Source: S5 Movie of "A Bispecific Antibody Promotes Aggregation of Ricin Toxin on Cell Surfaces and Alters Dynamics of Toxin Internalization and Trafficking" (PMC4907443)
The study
The authors ask whether engineered camelid single-domain (VHH) antibodies against ricin change how the toxin is taken up and transported in cultured human cells. They compare ricin alone, ricin with JJX12 (a bispecific antibody against the toxin's two subunits, RTA and RTB) and ricin with JNA6 (two copies of one RTB-binding VHH).

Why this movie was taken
It is the JNA6 condition of a three-movie set on late endosomes. Live A549 human lung epithelial cells were transiently transfected with RFP-tagged Rab7a to label late endosomes (red), so expression may differ between cells. Ricin-FITC (green) was pre-mixed with unlabelled JNA6, given to the cells for 20 min at 37°C, and unbound toxin was washed off before imaging. Single panel, 60x objective. The caption gives a total length of 90 min (the methods say 60 min); there are 60 frames. No clock or scale bar is visible. The caption warns that the red marker's total fluorescence is much stronger than the green, so overlap is hard to judge in raw images.

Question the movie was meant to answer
Where is the ricin signal over time when JNA6 is bound to it, and how does it relate to the late endosome marker?

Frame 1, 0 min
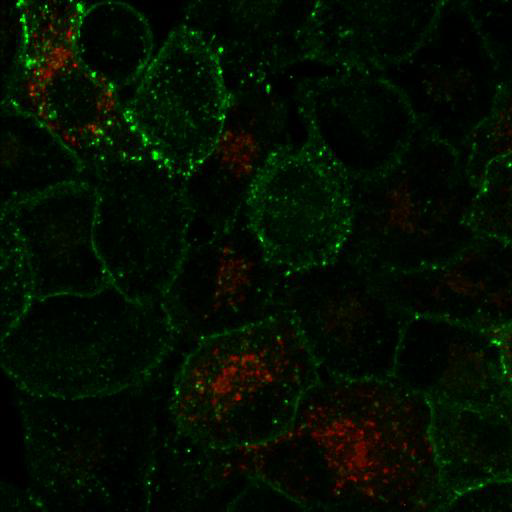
Ricin enters cells by way of its RTB subunit, a lectin that binds galactose-containing glycoproteins and glycolipids all over the cell surface. In other work, endocytosed toxin passes through early endosomes, and much of it recycles or goes on to late endosomes and lysosomes. A small fraction travels back through the Golgi to the ER, from where RTA reaches the cytosol and inactivates ribosomes. JNA6 carries two copies of an RTB-binding VHH, so it might cross-link toxins and alter their sorting; the movie asks whether this cargo reaches Rab7a late endosomes.

After the 20 min loading, much of the ricin is still at the plasma membrane, tracing most cells as a thin continuous rim, so JNA6 has not abolished attachment. Some cells carry coarse ricin puncta along their borders, probably surface clusters or endosomes just beneath the membrane, and finer puncta deeper inside suggest that uptake has begun. Rab7a labels vesicles gathered beside the nucleus in the transfected cells, as expected for late endosomes drawn inward by dynein, with expression varying widely. The two markers are mostly separate. A few ricin puncta lie among Rab7a vesicles in the strongest expressers, but the stronger Rab7a signal could hide faint ricin there.

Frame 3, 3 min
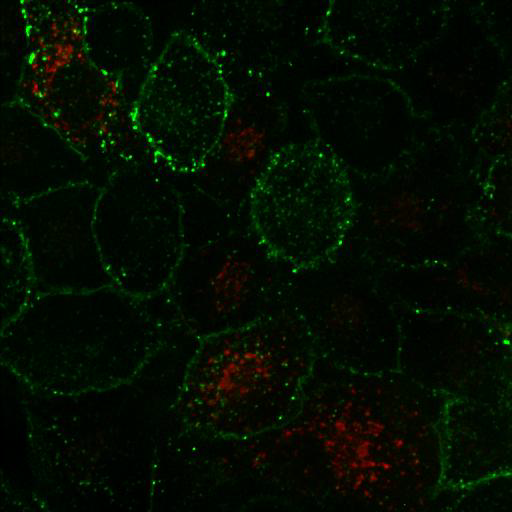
Ricin stays largely at the cell surface, but its endosomal carriers are moving, so uptake and trafficking continue with JNA6 bound. Beneath the nucleus of the strongly loaded Rab7a-expressing cell, coarse ricin puncta rearrange from frame to frame, as expected of endosomes carried along microtubules. Its neighbour keeps a chain of bright clusters along the facing border, which could be surface patches of cross-linked toxin or endosomes just inside.

In the large Rab7a-expressing cell lower in the field, more distinct ricin puncta now lie among and around the late endosomes. Most remain separate from Rab7a, so this is proximity, probably early endosomes moving inward, rather than clear delivery.

The membrane rims look thinner and more beaded across many cells at once, and cell outlines shift with them; a small focus change could explain this, so it is not good evidence that surface ricin has been internalised.

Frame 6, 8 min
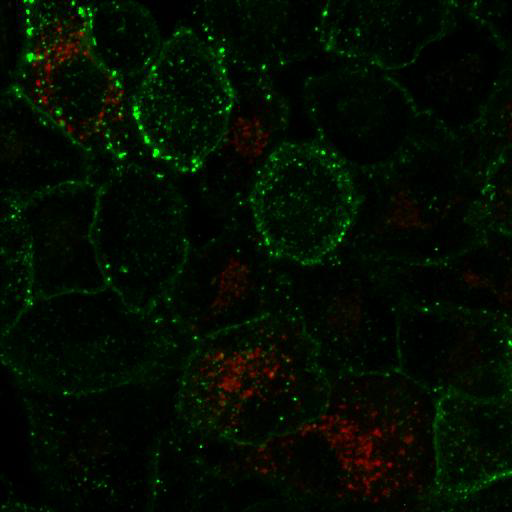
Ricin at the cell border stays in a beaded row of clusters while the endosomes beneath keep moving. Along the heavily loaded cell beside the strong Rab7a expresser, the lower border carries about 15 clusters throughout 3-8 min, so it is not coarsening as a whole, although its largest patch enlarges slightly. The biggest keep almost the same place, unlike freely transported endosomes, which favours surface or just-submembrane aggregates. JNA6 could promote them by bridging RTB subunits, but the companion movie of ricin alone also begins with many bright border clusters, so JNA6 is not needed to explain them.

Inside the same cell, ricin puncta look brighter and more distinct by 8 min, consistent with continued uptake. The round cell at the centre changes from speckled all over to a punctate ring around a sparser interior, which a deeper optical section would also produce.

Rab7a vesicles shuffle around the nuclei but stay clustered there. In the large lower expresser, a few puncta carry both signals at the edge of the cluster, hardly more than at the start; most ricin remains separate.

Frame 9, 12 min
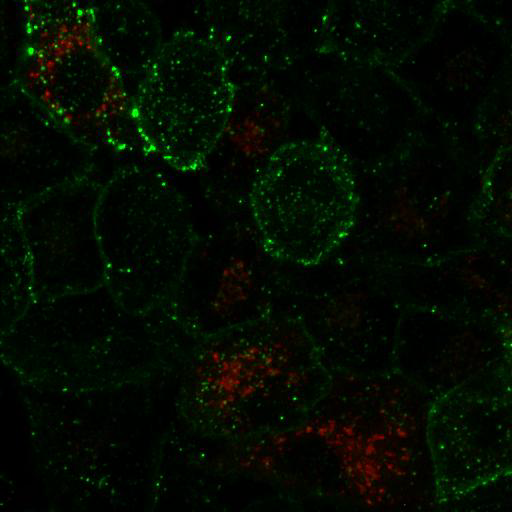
Ricin is leaving the continuous membrane label, but it has not yet clearly joined the late endosomes. The round central cell's rim loses about a fifth of its ricin signal from 6 to 12 min while its interior holds steady, so uniform bleaching alone does not explain the loss. Membrane rims fade in several other cells too, most clearly in the upper right group. This fits continued endocytosis with JNA6 bound, although a shift in focal plane could produce the same change.

In the strongly loaded Rab7a-expressing cell, ricin puncta lie among the Rab7a vesicles on both sides of the nucleus, and a few appear to carry both signals. The fine patterns of the two markers coincide no better there than at the start, and the same is true of the upper large expresser; its neighbour and a small weak expresser gain slightly at most. Most of these puncta are therefore probably early endosomes passing close to Rab7a compartments rather than cargo already delivered.

The largest border patches of the heavily loaded neighbour persist in nearly the same order, with small beads still between them, supporting anchored aggregates over mobile carriers.

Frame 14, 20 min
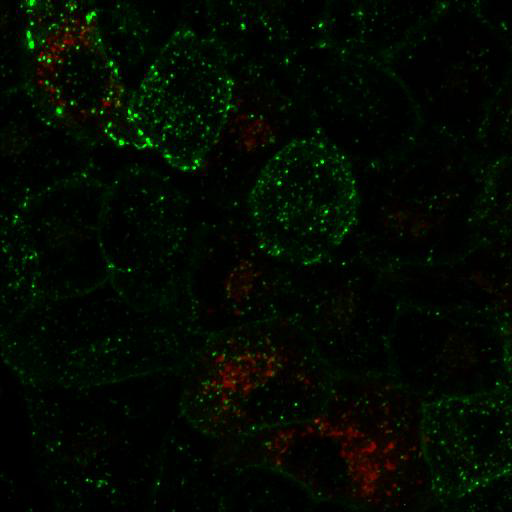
Ricin is shifting from continuous membrane label toward discrete puncta, consistent with continued endocytosis while JNA6 is bound. In the heavily loaded cell and the round central cell, puncta inside the outline become brighter and more numerous from about 15 min, while the rims thin or break up. However, these puncta cover the whole profile without leaving a nuclear gap, so the optical section may be grazing the upper or lower membrane, and some could be surface clusters.

Late endosomes give a clearer hint of delivery. In the small, weakly expressing cell between the round cell and the large lower expresser, the Rab7a cluster gains ricin signal from about 17 min, and mixed puncta persist around the large expresser's cluster. Ricin is probably accumulating there, although ricin-only puncta remain common.

The largest border patch, facing the strong Rab7a expresser, shrinks and dims, so the patches are less fixed than I suggested; internalisation, dispersal or a focus shift could explain this.

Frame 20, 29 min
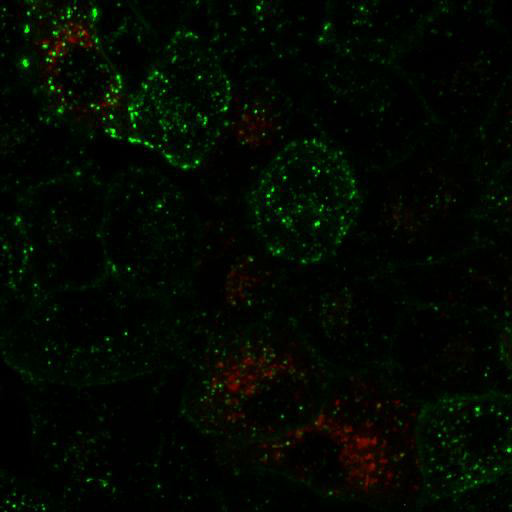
Ricin in the round central cell shifts from rim to interior, so that by 29 min the interior signal about matches the rim, as expected if endocytosis keeps drawing from the membrane pool while JNA6 is bound. The puncta there draw slightly closer together from about 24 min. In neither this cell nor the heavily loaded one do the carriers become clearly fewer and larger, so endosome fusion is not shown. Punctate rims persist in both, so a surface or just-submembrane pool remains. A changed optical section could contribute.

In the strong Rab7a expresser, ricin puncta stand out around a clearer nucleus, many beside Rab7a vesicles but few plainly mixed. The two large lower expressers keep mixed puncta at the edges of their clusters, whose cores remain mostly Rab7a only. Delivery is therefore probably partial, although strong Rab7a could mask faint ricin there.

The strong expresser's lower margin is drawing in, leaving bright ricin patches outside it, probably an early sign of contraction. Along its lower border and its neighbour's, a looped chain of ricin clusters straightens into a nearly continuous line, so this membrane-associated toxin moves with the cell edge and is not fixed in place.

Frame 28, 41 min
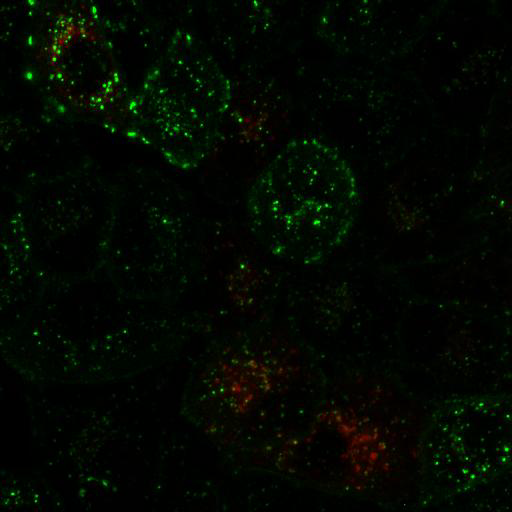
Internalised ricin is now gathering deeper inside the cells, as expected of endosomes carried inward along microtubules while JNA6 is bound. In the round central cell, gradual tightening leads from about 37 min to a patch of bright, partly merged carriers, and in the heavily loaded cell interior puncta collect into a compact group by 40-41 min. Several lightly loaded neighbours also show faint ricin clusters beside their nuclei, so the inward shift is widespread. None of these cells shows clear Rab7a signal, so the carriers could be late endosomes, recycling endosomes or vesicles near the Golgi. The grouping makes surface clusters a less likely explanation for the puncta than I allowed earlier.

In the strong Rab7a expresser, ricin puncta crowd into Rab7a-bearing regions on two sides of the nucleus, mostly beside Rab7a. In the upper large expresser, ricin over the Rab7a cluster rises by about a quarter from 30 min while it falls elsewhere in the cell, so delivery is probably increasing there rather than only being unmasked by dimming Rab7a. Its neighbour has mixed puncta around its cluster, but the core stays mostly Rab7a only.

Surface or submembrane ricin persists on the round cell's rim, while the line along the heavily loaded cell's lower border breaks into separate patches.

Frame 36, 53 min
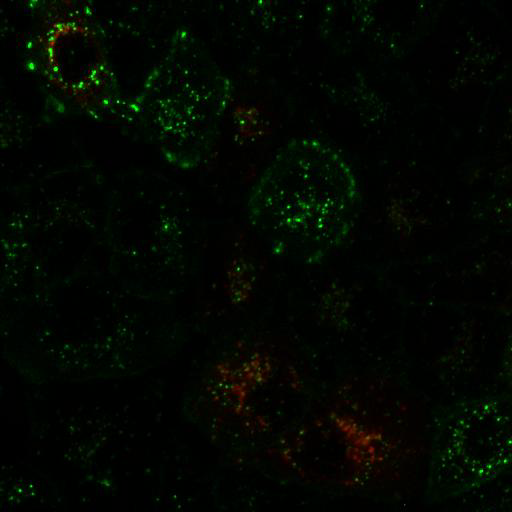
Ricin is now concentrated closer to the nucleus, among late endosomes, as expected of continued inward transport with JNA6 bound. In the strong Rab7a expresser, scattered vesicles tighten by 52-53 min into a narrow ring of ricin and Rab7a around a nuclear profile about a fifth narrower than at the start. Many ricin puncta there still sit beside Rab7a rather than clearly within it. The cell is drawing away from its neighbours, so contraction probably contributes, though a different optical section could too.

The lower large expresser now takes ricin into the body of its cluster: the Rab7a-bearing strand along its nucleus becomes mixed from about 49 min, leaving some vesicles Rab7a only. Ricin signal rises there while it falls in the rest of the cell, so delivery is a better explanation than unmasking by dimmer Rab7a. Mixed puncta also become more evident in the two small, weak expressers.

The ricin line below the strong expresser and its neighbour draws up into a short double row between them, probably marking both edges of a narrowing cell process. This supports membrane-associated toxin following a moving cell edge.

The round cell's merged carriers resolve into smaller puncta but stay grouped; surface ricin persists on its rim.

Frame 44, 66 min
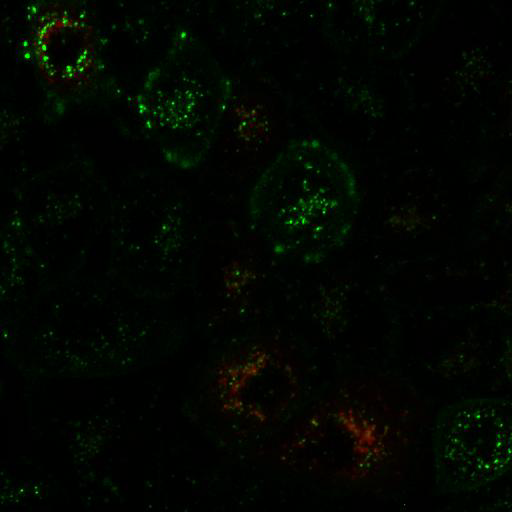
Internalised ricin keeps converging near the cell centre with JNA6 bound, consistent with net inward transport. Puncta in the heavily loaded cell tighten into a compact, rounded group by 64-66 min, and those in the round cell form a dense band. Because many puncta stay distinct, this looks more like clustering of carriers than wholesale fusion. Without clear Rab7a signal in either cell, the destination could be unlabelled late endosomes, recycling endosomes or the Golgi region.

In the upper large expresser, Rab7a vesicles draw into a crescent around the nucleus, with fewer separate ricin puncta and more mixed signal. Its neighbour's cluster is now mixed to a similar degree, with ricin about four times stronger over Rab7a than in the rest of the cell, so delivery is probable in both. The strong expresser differs: its large ricin puncta form a ring beside, and partly inside, the Rab7a rather than coinciding with it.

The ricin-lined process between the strong expresser and the heavily loaded cell thins to a single file by 58 min, then largely disappears as the strong expresser shifts away, probably by retraction. Clusters remain on the heavily loaded cell's facing border. The round cell's rim persists but blurs while its interior puncta stay sharp, so the membrane is moving out of the optical section and its pool is hard to judge.

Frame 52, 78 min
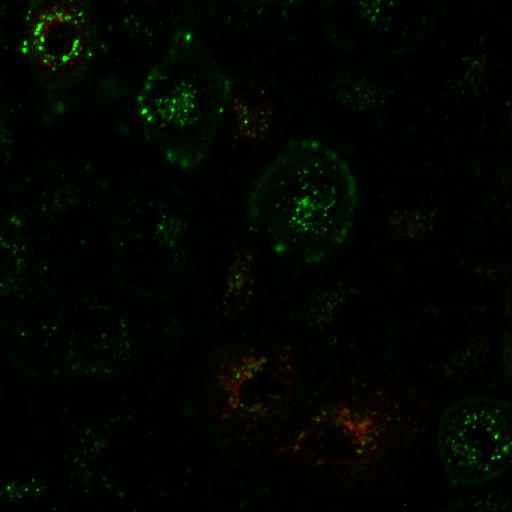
Ricin now appears to be held in perinuclear compartments, with only local reorganisation while JNA6 is bound. The heavily loaded cell's compact group barely tightens further, so inward transport there may be near steady state. In the round cell, the band of coarse puncta changes by 73-78 min into finer puncta around a bright, partly merged focus. This fits convergence near the microtubule-organising centre, though without Rab7a signal the compartment remains unidentified. The lower right cell keeps distinct ricin puncta around its nucleus as its angular outline becomes round, so clustering to one side is not universal and cell shape is changing as well.

Overlap with late endosomes has levelled off: both large lower expressers keep mixed signal through most of their perinuclear Rab7a bands, with some Rab7a-only areas, but the fine match between the markers changes little from 66 min. In the strong expresser the ring narrows again and some puncta look mixed, but ricin still mostly lies beside Rab7a and crowding could create false overlap.

Blurred rims and border clusters persist on the round and heavily loaded cells, so some ricin is still at or near the surface after more than an hour.

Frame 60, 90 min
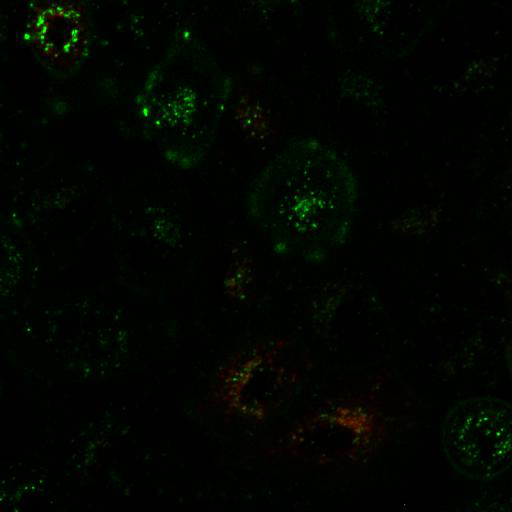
Ricin ends the movie largely in perinuclear compartments, still bordered by a lingering peripheral pool, so transport with JNA6 bound has slowed to local exchange. The heavily loaded cell's central group barely changes, but one of two neighbouring border clusters slides along the edge by 82-84 min, then moves inward toward that group by 90 min. This could be late internalisation or an endosome already beneath the membrane; its partner stays put. In the round cell, puncta stay gathered around the central focus, while its rim persists with less distinct beads.

In the two large expressers, mixed signal persists in the perinuclear Rab7a bands, supporting partial delivery to late endosomes; ricin there is about five times stronger than in the rest of the cell, so weakening Rab7a is not the only reason it shows. The strong expresser's ricin merges into coarser bodies close around the nucleus with much Rab7a outside them. That cell now has a rounded outline, its nuclear profile is about half its starting diameter, and it has shifted by more than that starting diameter, so contraction contributes to its crowding. The lower right cell's puncta remain dispersed. This movie alone cannot show whether JNA6 changes this routing relative to ricin alone.

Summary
Ricin's RTB subunit binds surface galactose-containing glycans. In other work, endocytosed toxin is recycled, sent to late endosomes and lysosomes, or carried in small part through the Golgi to the ER. Here, with JNA6 bound, ricin still attaches and appears to enter. At 0 min it traces most cell borders, with some puncta inside. By 12-29 min many rims have faded while the round cell's interior signal catches up with its rim, consistent with endocytosis; focus drift could contribute, but uniform bleaching would not change that balance. From about 37 min ricin carriers gather inward in heavily and lightly loaded cells, probably along microtubules. By 66 min they form central groups in the heavily loaded and round cells, while Rab7a vesicles form perinuclear clusters with mixed signal in both large expressers. From 66 to 90 min overlap changes little, though the round cell's band tightens into a focus and the strong expresser's puncta merge into coarser bodies. Meanwhile the strong expresser retracts and rounds up. Some peripheral ricin persists, and timing and loading vary widely between cells.

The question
This movie answers partly. With JNA6 bound, ricin shifts from mostly the cell border (0 min) through a mixed peripheral and punctate pattern (12-29 min) to mainly perinuclear compartments (66-90 min). In the two large lower expressers, ricin over the Rab7a cluster goes from about equal to the rest of the cell at 0 min to about five times stronger by 85 min, and the fine patterns increasingly match, in both cells by about 53 min. Ricin signal over the clusters holds or rises while it falls elsewhere, so dimming Rab7a cannot be the whole explanation. One small weak expresser behaves similarly; at the faintest Rab7a levels the overlap is less certain. The strong expresser is an exception: ricin crowds around its nucleus but stays beside Rab7a through 90 min. Strong Rab7a can still hide ricin, and vesicles closer than the resolution look merged. Untransfected cells are uninformative about overlap. The ricin-alone companion also shows ricin gathering over Rab7a clusters, so this route does not require JNA6; a difference in extent would need matched quantification. Antibodies against RTA delay ricin's exit from Rab7 vesicles in Vero cells [PMC4779987], but this movie does not measure exit.

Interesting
1. Ricin forms a compact juxtanuclear focus in the round cell, which lacks clear Rab7a signal. It could be unlabelled late endosomes, recycling endosomes or the Golgi region. In the JNA6 companion with a TGN marker, ricin mostly lies outside the marked Golgi ribbons, which weakens the Golgi option without excluding it. The clustering is clear; its identity is unknown. Co-imaging Rab11, TGN46 and endogenous Rab7 would test this.

2. Neighbouring cells carry very different ricin loads from 0 min, and the heavily loaded cells keep border signal longest. They may display more galactose-containing glycans or internalise more slowly. The variation is clear, though optical section contributes; the cause is a guess. Galactose-binding lectin staining, z-stacks and a surface-quenching assay would separate these.

3. The strong expresser retracts from its neighbour and rounds up, its nuclear profile shrinking to about half its starting diameter, and the lower right cell changes from angular to round by about 78 min. Cells also contract or round up in the companions with ricin alone and with JJX12, so JNA6 is not required. Toxin stress, phototoxicity or imaging conditions could cause it; a shifting optical section probably exaggerates it. I am confident the outlines change, but not why. Untreated imaged controls, z-stacks, and DNA and translation reporters would help.

